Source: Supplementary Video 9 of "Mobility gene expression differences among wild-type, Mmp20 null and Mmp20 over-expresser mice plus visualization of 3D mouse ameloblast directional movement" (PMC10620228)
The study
The authors made reporter mice whose ameloblasts (enamel-forming cells) are labelled with tdTomato, to image these cells and to isolate them for gene expression analysis in mice with normal, absent or excess MMP20, a tooth-specific proteinase.

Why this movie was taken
It is the ex vivo live-imaging part of the study. A mandibular incisor from a 4-5 day old Mmp20+/+ -AT4 mouse (normal Mmp20, lower-expressing reporter line) was dissected out, held between two pipette tips in culture medium at 37 °C, and viewed from the buccal side. Red: tdTomato driven by the Amelx (amelogenin) promoter, marking ameloblasts; its level varies from cell to cell. Blue: Hoechst33342, a DNA stain, used here to see the surrounding tdTomato-negative cells. Single panel, single-plane fluorescence microscopy, 10× objective. The incisal tip is to the right (stated for the tracked version of this movie). Images every 10 min for 12 h; printed clock 0h00m to 12h00m. The file has more frames than that interval gives, so some may be repeated or blended. No scale bar is visible.

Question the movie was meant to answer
Do the tdTomato-positive cells and the surrounding cells change position over 12 h, and if so, how?

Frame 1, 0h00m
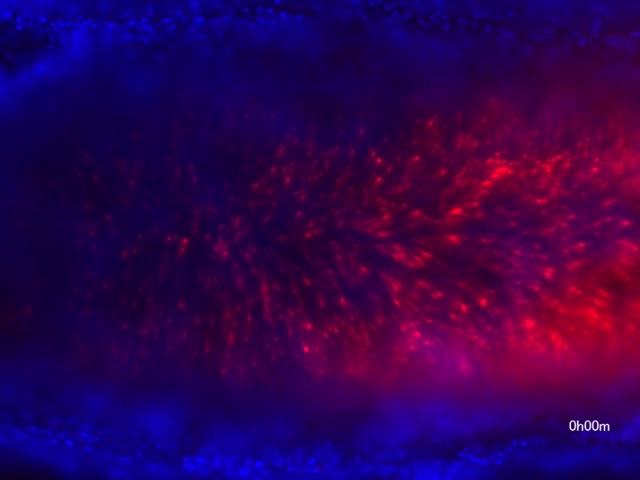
The mouse incisor grows throughout life, so its enamel epithelium works like a conveyor. Epithelial progenitors at the apical end supply cells that differentiate into ameloblasts as they are carried toward the incisal tip, at the right here. Secretory ameloblasts lay down amelogenin-rich matrix, and in rodent incisors rows of them are thought to slide past one another, leaving crossed enamel rods. MMP20 cleaves matrix proteins and, in other work, cadherins, which may loosen contacts enough for movement. This tooth has normal MMP20, so the movie asks how its ameloblasts move relative to one another and to their neighbours.

At the start, the ameloblast sheet already shows a differentiation gradient: Amelx-driven tdTomato is sparse and faint apically and stronger incisally, as expected if cells switch on the promoter and accumulate reporter as they mature. Neighbouring cells differ in brightness, so individuals can be followed. Many appear as short streaks fanning obliquely from the midline, which may reflect cell tilt or the curved epithelium seen in one focal plane. Hoechst-stained, tdTomato-negative cells flank the sheet, probably follicle or other supporting tissue, and offer a reference for tissue drift. One frame cannot show whether anything is moving.

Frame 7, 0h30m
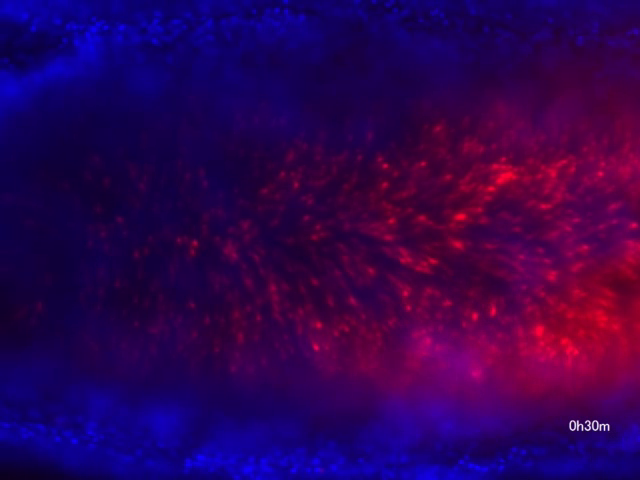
The ameloblast layer has begun to shift toward the incisal tip as a coherent sheet, with recognisable tdTomato-positive cells largely keeping their neighbours. The surrounding tissue is not still. Hoechst-stained nuclei beside the apical half also move incisally, about as far as nearby ameloblasts on one flank and roughly half as far on the other, while nuclei beside the incisal half barely advance or slip back slightly. Apically, then, ameloblasts and surroundings are probably carried together; displacement of ameloblasts relative to their flanks is clearer incisally.

The movement is uneven. Apical ameloblasts, and incisal ones on one side of the midline, travel about twice as far as incisal cells across it, so the sheet is shearing. This could be early differential sliding, but tilt or settling of the curved tooth could produce a similar pattern, especially because the first 10 min contribute from half to nearly all of the shift, depending on region. Sustained movement would favour an active or growth-driven process.

The tdTomato gradient and oblique pattern persist, with no clear new promoter activation; thirty minutes is short for reporter to accumulate.

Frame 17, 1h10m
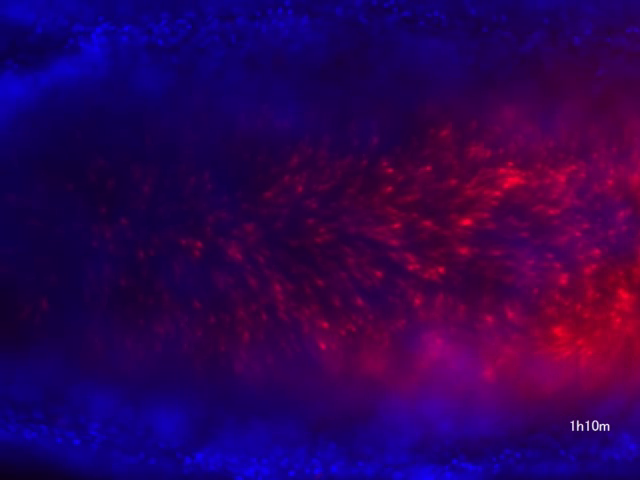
The ameloblast sheet keeps advancing incisally, and the movement is now clearly graded. Ameloblasts in the bright incisal cluster on one side of the midline travel roughly two to three times as far as those across the midline, while apical cells creep forward only slightly. That side already led at 0h30m, so the shear across the incisal sheet is growing rather than new. Cells across the midline also drift sideways, toward it.

Displacement accumulates progressively rather than in one jump, which weakens a brief settling of the tooth as the sole cause. The Hoechst-stained nuclei again split by position: beside the apical half of one flank they advance about as far as the apical ameloblasts, while beside the incisal half they stay in place or shift slightly apically, opposite to the ameloblasts next to them. Incisal ameloblasts therefore move past their flanks, whereas apical ones may simply share tissue movement; slow tilting or relaxation of the cut tissue remains possible. Neighbours mostly stay together, so the sheet is shearing regionally; I see no adjacent rows sliding in opposite directions.

Some cells blur while others sharpen near the incisal edge. In a single focal plane, this probably reflects depth change rather than promoter switching.

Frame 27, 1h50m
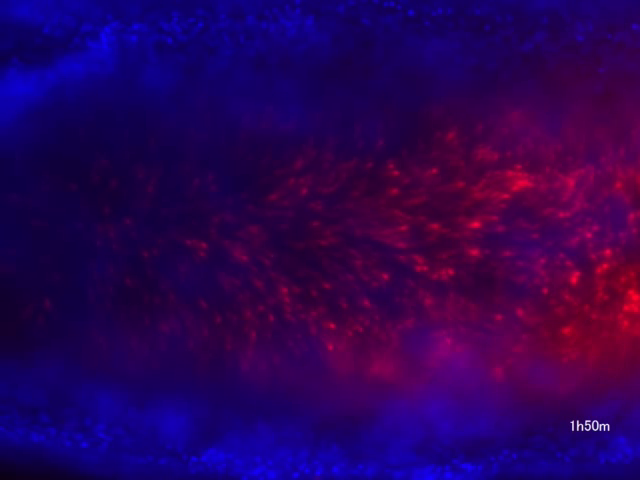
The ameloblast sheet keeps gliding toward the incisal tip, progressively rather than in jumps. Incisal ameloblasts on both sides of the midline now advance by similar amounts, so the strong side-to-side shear at 1h10m has eased, but they travel about twice as far as apical cells, so the sheet is lengthening along the tooth. Neighbouring tdTomato-positive cells keep their arrangement and oblique streaks, with no rows visibly sliding past one another; most cells are being carried together.

The Hoechst-stained nuclei beside the apical half now outrun the ameloblasts: on one flank they move incisally about twice as far as the nearest apical ameloblasts, and on the other at least as far. Nuclei beside the incisal half move little, and some shift slightly apically. The apical ameloblasts are therefore not advancing through a fixed surround; the margin itself is sliding or deforming. Only incisally do ameloblasts clearly overtake their flanks, and tilt or relaxation of the curved explant could contribute to both patterns.

Individual ameloblasts stand out more sharply in the bright incisal cluster, probably because they are entering the focal plane rather than making more tdTomato.

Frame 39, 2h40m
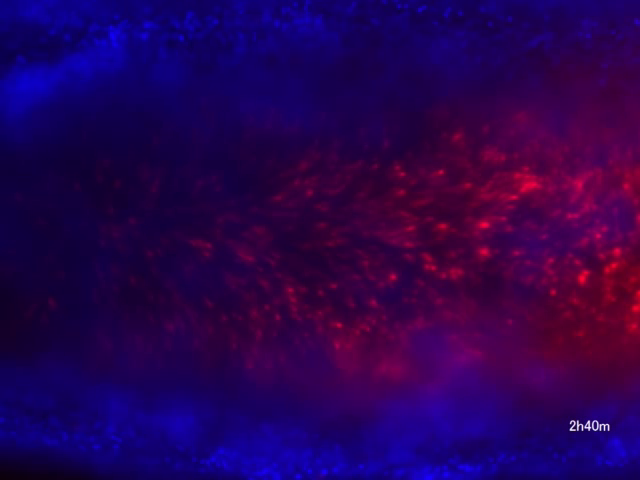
The ameloblast sheet continues its glide toward the incisal tip, with no pause or reversal. Recognisable tdTomato-positive cells keep their neighbours and their oblique arrangement, so they are still mostly carried together and no row visibly slides past the next. Incisal ameloblasts advance about twice as far as apical ones, and more still along one outer side, with intermediate travel between, so the sheet keeps lengthening along the tooth. Cells could be spreading apart as the tissue relaxes, or active movement could be stronger incisally; gradual tilting of the curved explant would also give this gradient.

Along that outer incisal side, away from the midline, several ameloblasts blur and fade while cells nearer the midline stay distinct. They are probably leaving the single focal plane, since promoter shutdown would not remove stable tdTomato this fast. This supports some change in depth or tilt.

The flanking Hoechst-stained nuclei show the opposite gradient. Beside the apical half of both flanks they move incisally about twice as far as neighbouring ameloblasts, whereas beside the incisal half they move less than the ameloblasts or, on one flank, hardly at all. Tissue around the sheet is therefore being displaced too, but not in step with it.

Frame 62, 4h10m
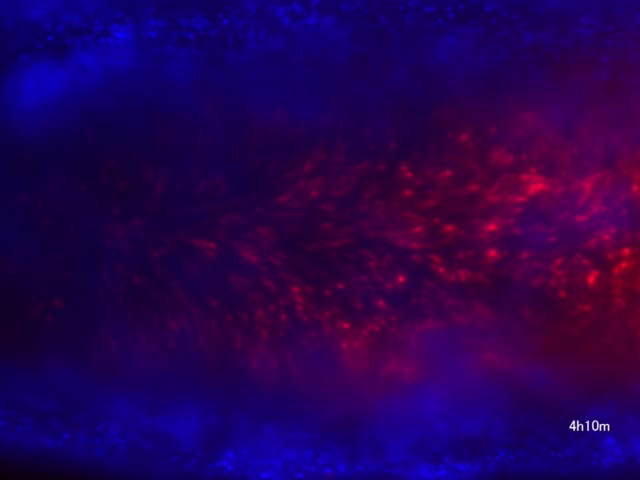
The ameloblast sheet is slowing: these 90 min carry most cells only about as far as the previous 50 min did. The gradient along the tooth persists, with apical ameloblasts travelling roughly half as far as incisal ones near the midline and cells on one outer incisal side going further still, so the sheet continues to stretch slightly. Neighbouring tdTomato-positive cells hold their spacing and oblique arrangement, and differences between adjacent cells stay small beside the travel of the sheet. No row slides past the next, although normal MMP20 is present; any such movement is too small to resolve here.

The Hoechst-stained surround moves unevenly. On one flank, nuclei beside the apical half shift incisally about twice as far as the ameloblasts nearest them; on the other they shift about as far or less. Nuclei beside the incisal ends stay nearly in place. Apical travel is therefore probably shared with attached tissue, while incisal ameloblasts still move past their flanks. Slowing in both cell populations would fit relaxation of the dissected explant, but failing motility or growth in culture is also possible.

Ameloblasts on the outer incisal side keep fading while more central neighbours stay distinct. This fits continued tilt or depth change; bleaching may contribute, but promoter shutdown is not needed.

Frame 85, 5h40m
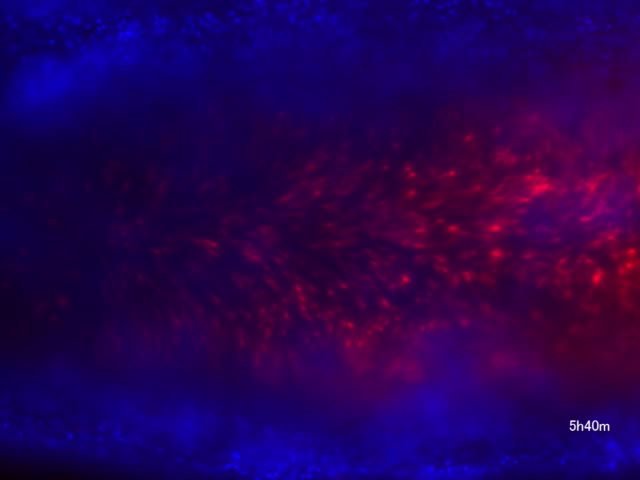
The ameloblast sheet now creeps toward the incisal tip at about half its previous pace and nearly as one piece. Faint apical tdTomato-positive cells travel only a little less than bright incisal ones near the midline, so the stretching along the tooth has largely stopped. One outer incisal side is the exception: its blurred ameloblasts still move about twice as far. Neighbours keep their spacing and oblique arrangement, and no rows slide past one another.

Such uniform travel could be coherent tissue advance or explant drift, but the Hoechst-stained tissue argues against a rigid shift. On one flank, nuclei beside the apical half move incisally about twice as far as the ameloblasts next to them, on the other about equally, while those near the incisal end of the first flank hardly advance. A diffuse Hoechst-stained patch lying across the incisal ameloblasts also shifts slightly sideways, which the cells in the same place do not share. It is probably a layer at another depth, so the tissue layers are slipping or tilting relative to one another.

The outer incisal ameloblasts remain blurred, yet a line of tdTomato-positive cells slightly more apical, along the same outer edge, sharpens. Bleaching alone would not do both, so the curved epithelium is probably still changing depth through the focal plane.

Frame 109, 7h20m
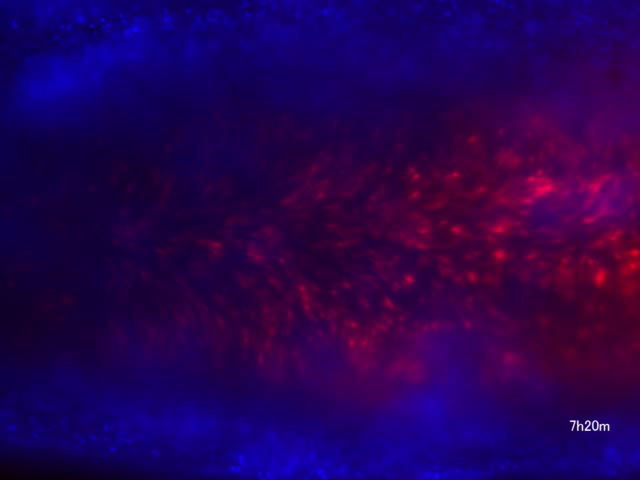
The ameloblast sheet is still advancing slowly toward the incisal tip, now essentially as a single unit except along one outer incisal side, where blurred cells still travel further. Faint apical tdTomato-positive cells travel at least as far as the bright incisal ones near the midline, so the stretching of the first hours has not resumed. Neighbours keep their spacing and oblique arrangement, and no row visibly slides past another, which suggests their attachments hold on this timescale.

The Hoechst-stained tissue is not uniform. Nuclei beside the apical half of both flanks shift incisally as far as nearby ameloblasts or further, while those beside the incisal half make little incisal progress, and on one flank they move outward, away from the midline. The diffuse Hoechst-stained patch across the incisal ameloblasts drifts the same sideways way, while the ameloblasts there do not follow. Rigid drift would carry all of these equally. Soft tissue around the sheet is therefore probably shifting or tilting separately, and only incisally do ameloblasts outrun their flanks.

On the outer incisal side, several previously blurred ameloblasts become more distinct, reversing the earlier fading there. That argues against bleaching or reporter loss as its main cause and favours cells passing through the focal plane.

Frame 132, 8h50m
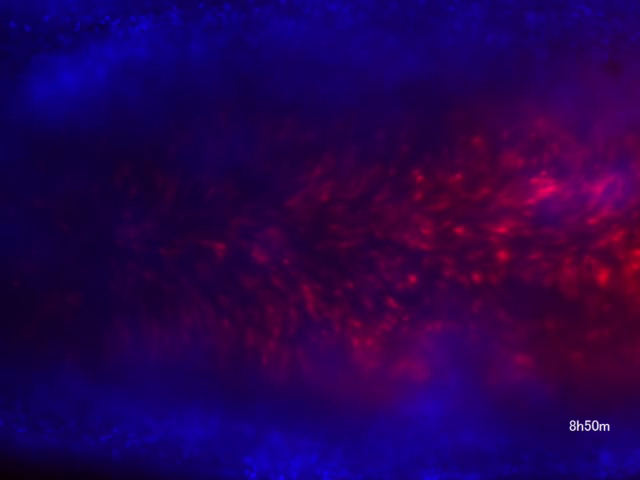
The ameloblast sheet advances a little further toward the incisal tip, still mainly as one piece. Apical and incisal tdTomato-positive cells near the midline travel almost equal, short distances and keep their neighbours, so attachments within the sheet appear to hold. No rows slide past one another at this resolution.

The clearer difference now lies across the tooth. On one outer incisal side, a blurred patch of ameloblasts moves incisally two to three times as far as cells near the midline. Hoechst-stained nuclei beside the apical half of both flanks also move ahead, about twice as far as nearby ameloblasts, while nuclei beside the incisal half mostly do not advance; on the flank opposite the blurred patch they shift outward instead. The diffuse Hoechst-stained patch over the incisal ameloblasts continues sideways in that direction. The surrounding tissue is therefore not a fixed track that ameloblasts pass: apically it outpaces them, incisally it lags or moves across. That argues for slow rotation, relaxation or shear of the explant, or creep of the attached soft tissue, rather than ameloblast motility alone.

The overall tdTomato gradient persists, with no clear sign of new promoter activation.

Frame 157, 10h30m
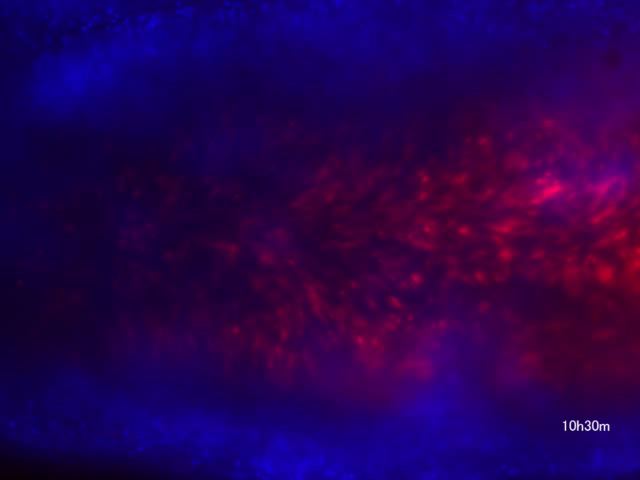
The ameloblast sheet is still creeping incisally, but the pattern along the tooth now leans the opposite way from the first hours. Several faint apical tdTomato-positive cells travel roughly twice as far as the slowest bright cells near the incisal midline, while cells to either side of that midline move an intermediate distance. The sheet may therefore be compacting slightly along its length. Cells pushing from behind could do this, but so could bending or tilt of the curved explant, which foreshortens it. Neighbours stay together, and no rows slide past one another.

The Hoechst-stained tissue again moves unevenly. The diffuse patch beside the apical end advances about as much as nearby ameloblasts, whereas the flank that moved ahead at 8h50m appears to shift further still while its distinct nuclei gradually blur. Those nuclei are probably leaving the focal plane, so this flank is changing depth as well as sliding. That strengthens slow explant rotation or soft-tissue creep as part of the movement.

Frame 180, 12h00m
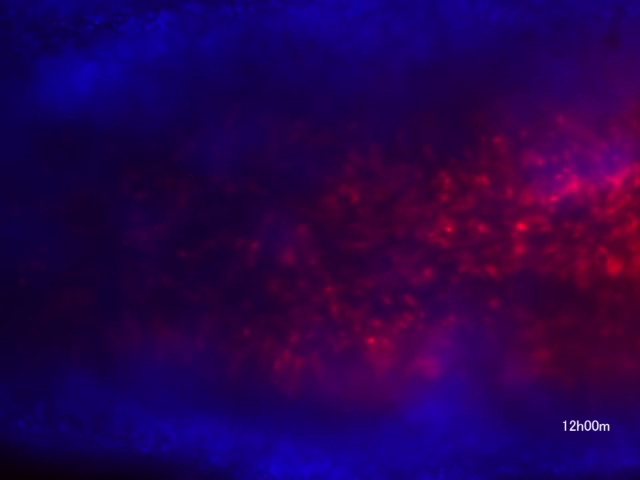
The ameloblast sheet is still being carried toward the incisal tip, but no longer at an even pace. From about 11h20m it accelerates several-fold, so many central and incisal cells cover half or more of this interval's travel in its last 40 min. Central cells and bright cells on one side of the midline travel up to about twice as far as cells on the other side, including the large bright incisal one, and the most apical cells travel least, so the sheet shears regionally. Neighbours largely stay together, and no adjacent rows visibly slide past each other, though blur now limits that test.

During the same late step, several bright incisal streaks become compact spots. Ameloblasts could be shortening or rounding, but the shared change more likely reflects tilt or a different level of these tall cells entering focus. A sideways shift at the incisal end, shared by ameloblasts and the nearby flank, also suggests the explant turned.

Yet the late step is not one rigid translation. Hoechst-stained tissue beside the apical end and along the margins advances only a fraction as far as the central ameloblasts. Over 12 h, then, ameloblasts show net incisal displacement, unevenly shared by surrounding tissue; active migration remains unproven, and MMP20's role cannot be judged without the other genotypes.

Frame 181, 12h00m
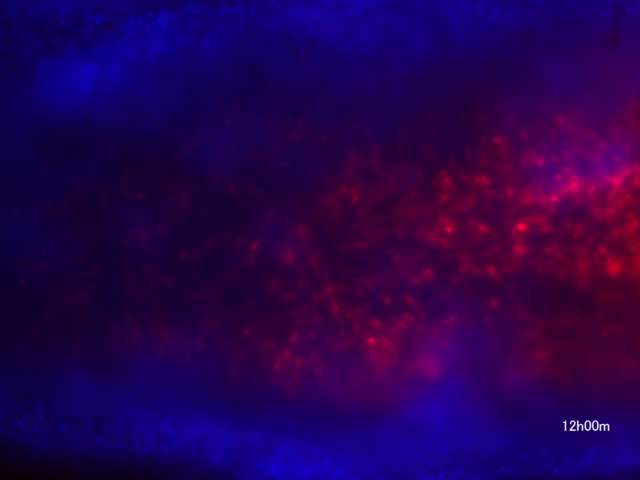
The ameloblast sheet shows no change here. The clock still reads 12h00m, and every recognisable tdTomato-positive cell and the Hoechst-stained tissue on both flanks hold the same positions, so this is almost certainly a repeat of the final time point. The slight softening of the faint apical cells comes with no displacement and reflects image quality, not reporter loss. The stillness therefore does not mean that the ameloblasts have stopped moving.

The reading of the 12 h stands: tdTomato-positive ameloblasts were carried toward the incisal tip mostly as a connected sheet, with regional shear and uneven movement of the surrounding tissue. Sliding of individual rows was not resolved, and explant tilt or relaxation could account for part of the travel. Tracking cells against a fixed tooth landmark, and comparing incisors with absent or excess MMP20, would be needed to separate active migration from passive transport.

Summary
The mouse incisor renews itself from its apical end: ameloblasts differentiate, switch on Amelx and move incisally while secreting enamel matrix. At 0h00m, tdTomato showed this gradient, sparse and faint apically and strong incisally.

Over 12 h the ameloblasts moved incisally as a largely connected sheet, by about a tenth of the imaged length, mostly keeping their neighbours. The pace was not steady: many traceable cells covered roughly 40-50% of their travel to 8h50m by 1h50m, slowed through about 4-5 h, crept, then accelerated several-fold from about 11h20m. Side-to-side shear was strongest near 1h10m. Incisal cells travelled about twice as far as apical ones from 1h10m to 4h10m; the sheet then moved almost as one piece, apart from one faster outer incisal side, until regional differences returned after 8h50m. Some incisal streaks became spots during the late step.

Hoechst-stained tissue moved too, but not in step. Beside the apical half it advanced incisally, often further than adjacent ameloblasts; beside the incisal half it made little net progress. Focus changed throughout, so tilt, relaxation or rotation of the explant probably adds to any growth-driven or active movement. Sliding between rows was not resolved.

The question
Partly answered. The tdTomato-positive cells clearly changed position: recognisable ameloblasts lie progressively more incisally at 0h00m, 1h50m, 5h40m, 8h50m and 12h00m, mostly in the same arrangement.

Whether surrounding cells did depends on place. Nuclei flanking the incisal half stay nearly fixed along the tooth, so incisal ameloblasts do pass them. Nuclei and diffuse tissue flanking the apical half shift incisally, clearly by 0h30m on one flank and on both by 2h40m, so apical ameloblasts do not simply pass a fixed surround. A diffuse Hoechst-stained patch over the incisal ameloblasts drifts sideways instead.

The movie does not show whether ameloblasts migrate actively, because it has no fixed tooth landmark and a changing focal plane. One genotype cannot show MMP20's role.

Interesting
1. The ameloblast sheet slows over the first 4-5 h, then surges from 11h20m while the margins move much less. The slowing could be tissue recoil after dissection, or growth or motility failing in culture; the surge fits neither alone and may be a slip or tilt of the explant. The timing is fairly certain, the causes are not. Imaging after several hours' rest, with beads on the mineral and with myosin or proliferation inhibitors, would separate these.

2. Oblique ameloblast streaks fan from the midline, and several incisal ones become spots before 12h00m. The fan may reflect cell tilt related to rod direction, since a z-stack from the same mouse line shows elongated, curved ameloblasts; the spots may be a new focal level or cell shortening. The pattern is clear, its meaning uncertain. Membrane-labelled z-stacks, matched to enamel rods in the same tooth, would test this.

3. The faint apical edge of tdTomato moves incisally with its cells, with no obvious new positive cells filling in behind. Differentiation may be slow or stalled ex vivo, though reporter delay, defocus and bleaching could hide it. Confidence is low. Longer z-stack imaging with a short-lived Amelx reporter, viability staining and EdU would help.

